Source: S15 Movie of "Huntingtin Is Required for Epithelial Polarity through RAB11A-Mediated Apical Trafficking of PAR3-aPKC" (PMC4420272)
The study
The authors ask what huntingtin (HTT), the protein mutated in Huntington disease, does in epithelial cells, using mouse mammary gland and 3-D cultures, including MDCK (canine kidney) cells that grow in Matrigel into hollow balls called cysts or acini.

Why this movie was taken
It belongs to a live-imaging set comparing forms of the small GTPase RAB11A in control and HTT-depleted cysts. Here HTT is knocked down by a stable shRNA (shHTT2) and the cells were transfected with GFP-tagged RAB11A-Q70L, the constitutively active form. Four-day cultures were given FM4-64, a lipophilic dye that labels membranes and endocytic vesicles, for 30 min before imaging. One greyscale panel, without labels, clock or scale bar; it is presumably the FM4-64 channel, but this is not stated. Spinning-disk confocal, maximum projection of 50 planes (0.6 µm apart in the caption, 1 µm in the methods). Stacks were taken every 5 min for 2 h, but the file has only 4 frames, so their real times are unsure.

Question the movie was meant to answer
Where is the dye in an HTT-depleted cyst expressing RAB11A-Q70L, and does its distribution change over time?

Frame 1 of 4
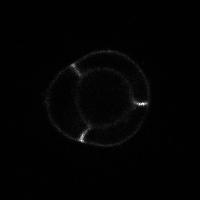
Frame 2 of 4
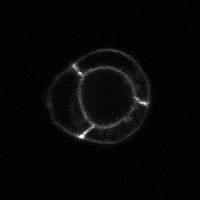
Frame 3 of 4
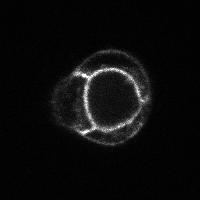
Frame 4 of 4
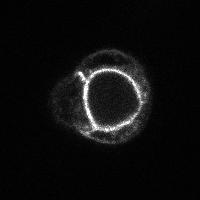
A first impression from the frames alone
The apical membrane becomes far brighter than the basal membrane that presumably supplies it. Seen: the apical outline goes from the faintest membrane in frame 1 to the brightest continuous structure in frame 4, while basal label rises early and then plateaus without a general fall. Known: tight junctions limit spread of a basally applied lipophilic dye to the apical side. Inference: simple equilibration by leakage would tend to level the two surfaces, so apical excess points to directed transcytosis, slow apical retrieval, or an apical membrane that holds more dye per length because of microvilli or lipid composition. The last option needs no RAB11A activity and is not ruled out by the movie.

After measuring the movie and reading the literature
Dye builds up on the cyst's inner surface
In the one cyst filmed, a membrane dye given from outside ended up three to nine times brighter on the cavity-facing side of all three cells than on their outer side, but a plain control cyst shows a similar rise and the paper already reports and plots it.

What cannot be settled comes first: no file here has endocytosis blocked, a junction leak test, or dye on both sides, so the cause of the bright lumen-facing outline is inferred, not tested.

What is seen is firm for this cyst. FM4-64 first marks the outer and lateral membranes. In 3 of 3 cells the apical/basal ratio goes from 0.8-0.9 at 30 min to 3.2, 4.3 and 8.8 at 120 min (times from Fig 6I). Basal label rises early and then plateaus. The largest value has a blurred basal edge. Black level barely matters and saturation would lower the ratio.

Does it repeat? Of five movies opened, two have a single lumen that could be traced. Plain control S1, with no GFP or added RAB11A, climbs from 0.62 to 5.53 with flat basal signal, so active RAB11A is not needed for the excess in that cyst. Control plus Q70L (S12) agrees only partly: it starts at 1.64, ends at 2.13, and its basal signal keeps rising, with noise early and heavy saturation late. The three multi-lumen cysts do not give a clean ratio. A coarse measure stays flat or falls in all three, but hand scans find inner signal above the rim in S3 (one scan) and about 1.3-fold in S16 (two walls). I therefore do not claim the excess is absent after HTT depletion.

The interpretation is partly supported. Simple levelling would not by itself give several-fold excess per outline length. The authors' nocodazole cyst, where label stays in the cytosol (Fig 5C, D), favours microtubule-dependent transport. Yet lateral contacts, expected to be two membranes, are already 7.6 times the basal outline at 30 min. Brightness per outline is thus not dye per membrane, and microvilli, lipid affinity or unresolved subapical vesicles could supply much of the factor. Total signal keeps rising and no washout is described, so leak plus capacity stays open. The first reader had already allowed for this.

The source paper reports the phenomenon: basolateral label at 30 min, apical label at 2 h, rescue by Q70L, these frames in Fig 6I, related rows in Fig 5A, B and J, and a control line scan with apical about ten times basolateral in Fig 5D. Among other papers opened, the nearest is PrP transcytosis in MDCK cysts (PMC4936696), a protein rather than a dye.

The finding is real, ordinary and in the source paper. What remains is a caution that apical FM4-64 brightness may mix delivery with membrane capacity.

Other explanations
1. Leak or permeation into the lumen plus a larger or more dye-retaining apical surface (about 20%). For: lateral/basal 7.6 at 30 min; total signal still rising and no washout described; inner excess also in depleted cysts. Against: nocodazole changes the label. Not excluded.
2. Slow apical retrieval as the main cause (about 10%; can also act with the above). No pulse-chase; untested.
3. RAB11A-Q70L is required for the excess as such (under 3%). Against: 1 of 1 plain control measured reaches 5.5. Whether Q70L is required in HTT-depleted cells is a different question: the authors say so, and I have 1 cyst per condition.
4. Artefact (about 2%): gain cancels, saturation lowers the ratio, and the no-GFP control repeats it. Blur of the left basal edge can inflate that cell only.
Note: the captions say maximum projection, but the lumen is only about 10% as bright as the ring, so the frames look like one or few planes (inference). A change of plane between frames is possible.

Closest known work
Nearest: PMC4420272 (source, opened): same excess shown in Figs 5A, 5C, 6I and plotted in 5D. Left as new: only my ratio time course and the capacity caution, neither a new phenomenon.
PMC4936696 (opened, passages): PrP basolateral-to-apical transcytosis in MDCK filters and Matrigel cysts, with 4 degree control. Same direction and model; differs as a protein cargo followed by antibody.
PMC13547361 (opened, passages): podocalyxin taken from outer membrane to nascent lumen; protein cargo, lumen initiation.
PMC11609601 (opened, no match for FM dye or transcytosis).
PMC9768590 (abstract opening only): Shh to the MDCK apical side through Rab11 recycling endosomes.
Ten searches gave no other FM-dye apical/basal measurement in cysts.

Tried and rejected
GFP bleed-through as a necessary cause (S1 has no GFP); black-level offset; saturation (lowers the ratio); frame-4 left-cell tracing error (re-measured). Absence in HTT-depleted cysts: tried with a depth-from-edge measure and hand scans; not established. The depth measure's mask fails in early S12 frames and it mixes lateral, apical and perilumenal signal. I withdraw any claim that the excess is missing in depleted cysts.

